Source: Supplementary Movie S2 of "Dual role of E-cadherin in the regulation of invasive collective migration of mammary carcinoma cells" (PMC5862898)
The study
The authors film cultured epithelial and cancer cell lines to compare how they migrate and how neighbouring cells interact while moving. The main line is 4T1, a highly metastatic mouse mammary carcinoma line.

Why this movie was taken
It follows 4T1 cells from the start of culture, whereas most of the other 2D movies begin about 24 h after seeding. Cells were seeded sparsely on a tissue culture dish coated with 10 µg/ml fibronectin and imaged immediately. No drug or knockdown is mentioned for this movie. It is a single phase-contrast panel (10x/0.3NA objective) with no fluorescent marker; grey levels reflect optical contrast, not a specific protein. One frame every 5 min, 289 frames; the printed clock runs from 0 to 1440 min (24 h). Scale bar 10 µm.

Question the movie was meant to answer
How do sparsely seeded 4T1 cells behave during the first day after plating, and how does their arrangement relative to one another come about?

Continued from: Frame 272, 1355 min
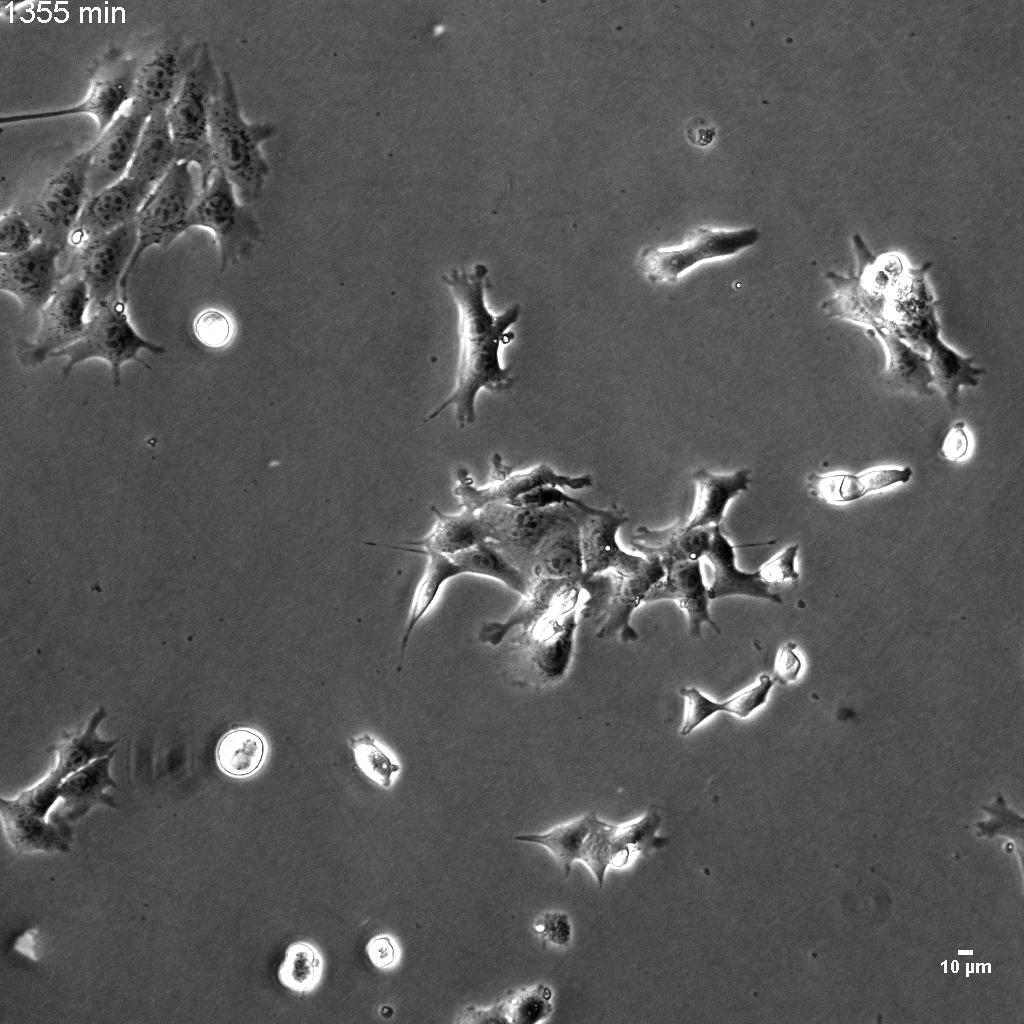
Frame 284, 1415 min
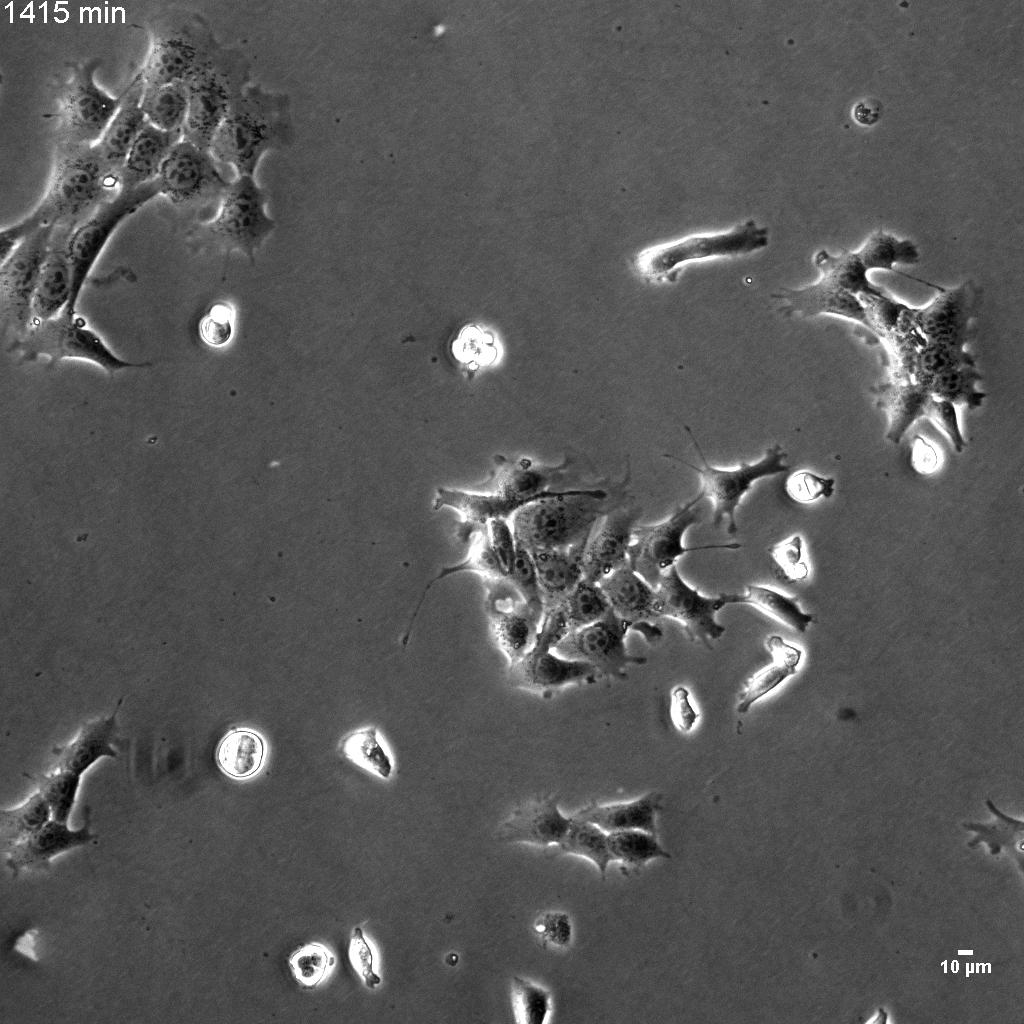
The ring and branched trio now merge into one closely packed sheet. The ring's bright daughters respread by 1365 min, and their neighbours flatten against one another, suggesting firmer adhesion. The sheet's far edge still pulls outward: the upper trio cell is drawn onto a thin strand from 1385 min, the lower one elongates on a narrow link, and the small bright cell beside it separates.

The chain of three proves short-lived, as suspected. It breaks by 1375 min, but two members rejoin by 1395 min. As the right-hand group stretches, the single below it joins by 1395 min and probably flattens as a spindle. One of the linked pair then leaves its partner and reaches the same edge by 1415 min.

Above the ring, the body whose furrow regressed hours earlier, and which showed two nuclear regions, gathers into one round cell between 1380 and 1395 min. It has three lobes at 1400 min and more at 1415 min. A binucleate cell with extra centrosomes would explain such a multipolar attempt, which is common in some tetraploid cells in other work (PMC3208627); near-simultaneous divisions or blebbing remain possible. The group below the ring now shows perhaps four flattened cells.

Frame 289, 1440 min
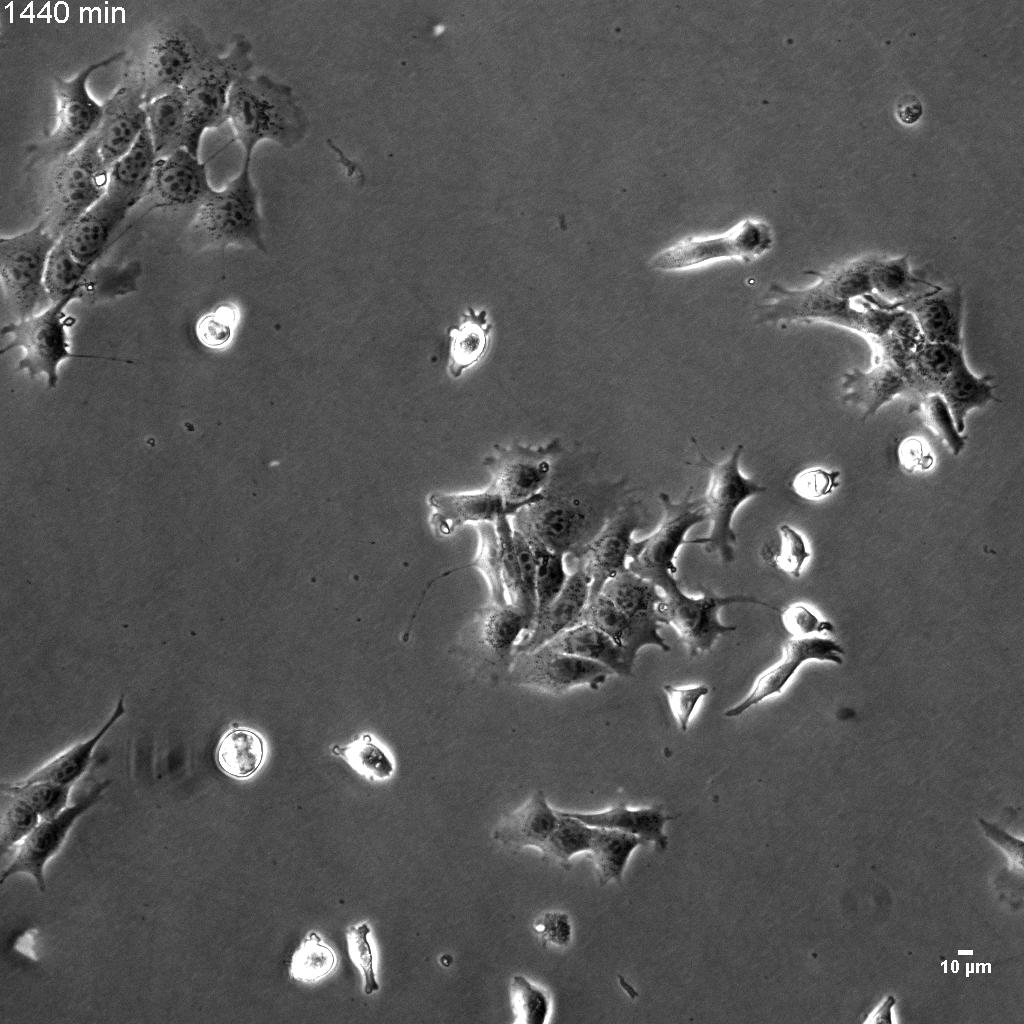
By 24 h the cells, seeded mostly apart, form cohesive but leaky groups, assembled through both encounters and retained daughters, and members still change partners. In the merged central sheet, the upper outlying cell swings back by 1430–1440 min and its rear lies close to a neighbour, perhaps touching. The lower one shortens and brightens as its link thins to a long strand, and by 1440 min it lies against the elongated cell outside the sheet, so it may be changing partners under opposing traction.

The right-hand group folds its outer cell inward and closes the gap by 1430–1440 min, while a hole opens in the large sheet, spanned by a fine strand. Adhesion and contractile pulling thus still compete.

The lobed cell above the ring becomes one body by 1425 min and puts out small protrusions. Either its furrows regressed once more or the lobes were blebs; in both cases it leaves no separate daughters. Two isolated round cells remain almost stationary, so not every cell was recruited.

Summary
4T1 cells build groups by crawling into one another and by keeping their daughters. At 0 min about two dozen mostly round cells sit apart on fibronectin. They start crawling before they are fully flat; cells join by 45 min and the first division shows at 60 min. From about 170–220 min more cells round up and divide, and many daughters stay together. By 610 min one cluster has become a closely packed sheet, while sisters once about 50 µm apart have reunited. From 745 to 1050 min groups stretch, recoil, exchange members and grow by internal division, probably as actomyosin traction competes with cadherin adhesion. From 1245 min a cell bridges the central ring and a branched trio; another divides at that bridge by 1295 min, and the two groups merge by 1415 min. At 1440 min three large groups dominate, with smaller groups and single cells around them. The three largest connected outlines hold about a quarter of the cell-covered area at the start and about two-thirds at the end, while that area roughly triples. Cohesion stays incomplete: gaps open, members leave, and a few cells scarcely move.

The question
Sparsely seeded 4T1 cells do not stay dispersed: during the first day they gather into dynamic, reversible groups through encounters and retained daughters, with later fusion between groups. The movie shows this clearly; compare 0, 610, 990, 1280 and 1440 min. Unstable 4T1 junctions are also reported elsewhere (PMC11391819). The movie only partly answers how the arrangement arises. Encounter at 45 and 340 min, sister retention at 190–250 min and group merging at 1245–1415 min are visible, but their relative contributions were not measured. Sisters pulled apart by 1275 min show that shared birth does not fix membership. Chance collision and attraction cannot be distinguished without tracking, and the adhesion molecules are unseen.

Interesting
First, stretched neighbours often recoil together, as at 430–520, 1120–1140 and 1315–1325 min. Thin tethers may preserve partnerships. The recoil is clear, but the tethers' identity is not visible here: adhesions, retraction fibres or cytokinetic bridges are possible. The legend of Movie S8 from the same study says that E-cadherin-depleted 4T1 cells lack tethers to neighbours, which points to adhesions for many of them. Laser cutting, with E-cadherin and midbody markers, would test whether they are needed for the recoil.

Second, grouped cells are mostly flat at 990 and 1440 min, whereas many singles are round and refractile. Contact might promote spreading, or well-spread cells might simply meet more partners. I am moderately confident of the association, not its direction. Measuring each cell's area before and after contact, with and without E-cadherin blocking, would help, provided mitotic cells are excluded.

Third, one single above the central ring appears to fail cytokinesis: its furrow of 645–655 min is gone by 695 min, two nuclear regions lie in the flattened body by about 1310 min, and it then rounds into three lobes at 1400 min that collapse into one body by 1425 min. A binucleate cell attempting a multipolar division fits best, but two closely apposed daughters or blebbing are possible. DNA and centrosome markers would decide.

Fourth, one almost stationary cell stays isolated and looks large and round, with a dense inclusion at 990 min and divided contents at 1440 min. It could be dying, arrested in mitosis or a cell-in-cell structure; I am unsure. Membrane, DNA and viability dyes would distinguish these.

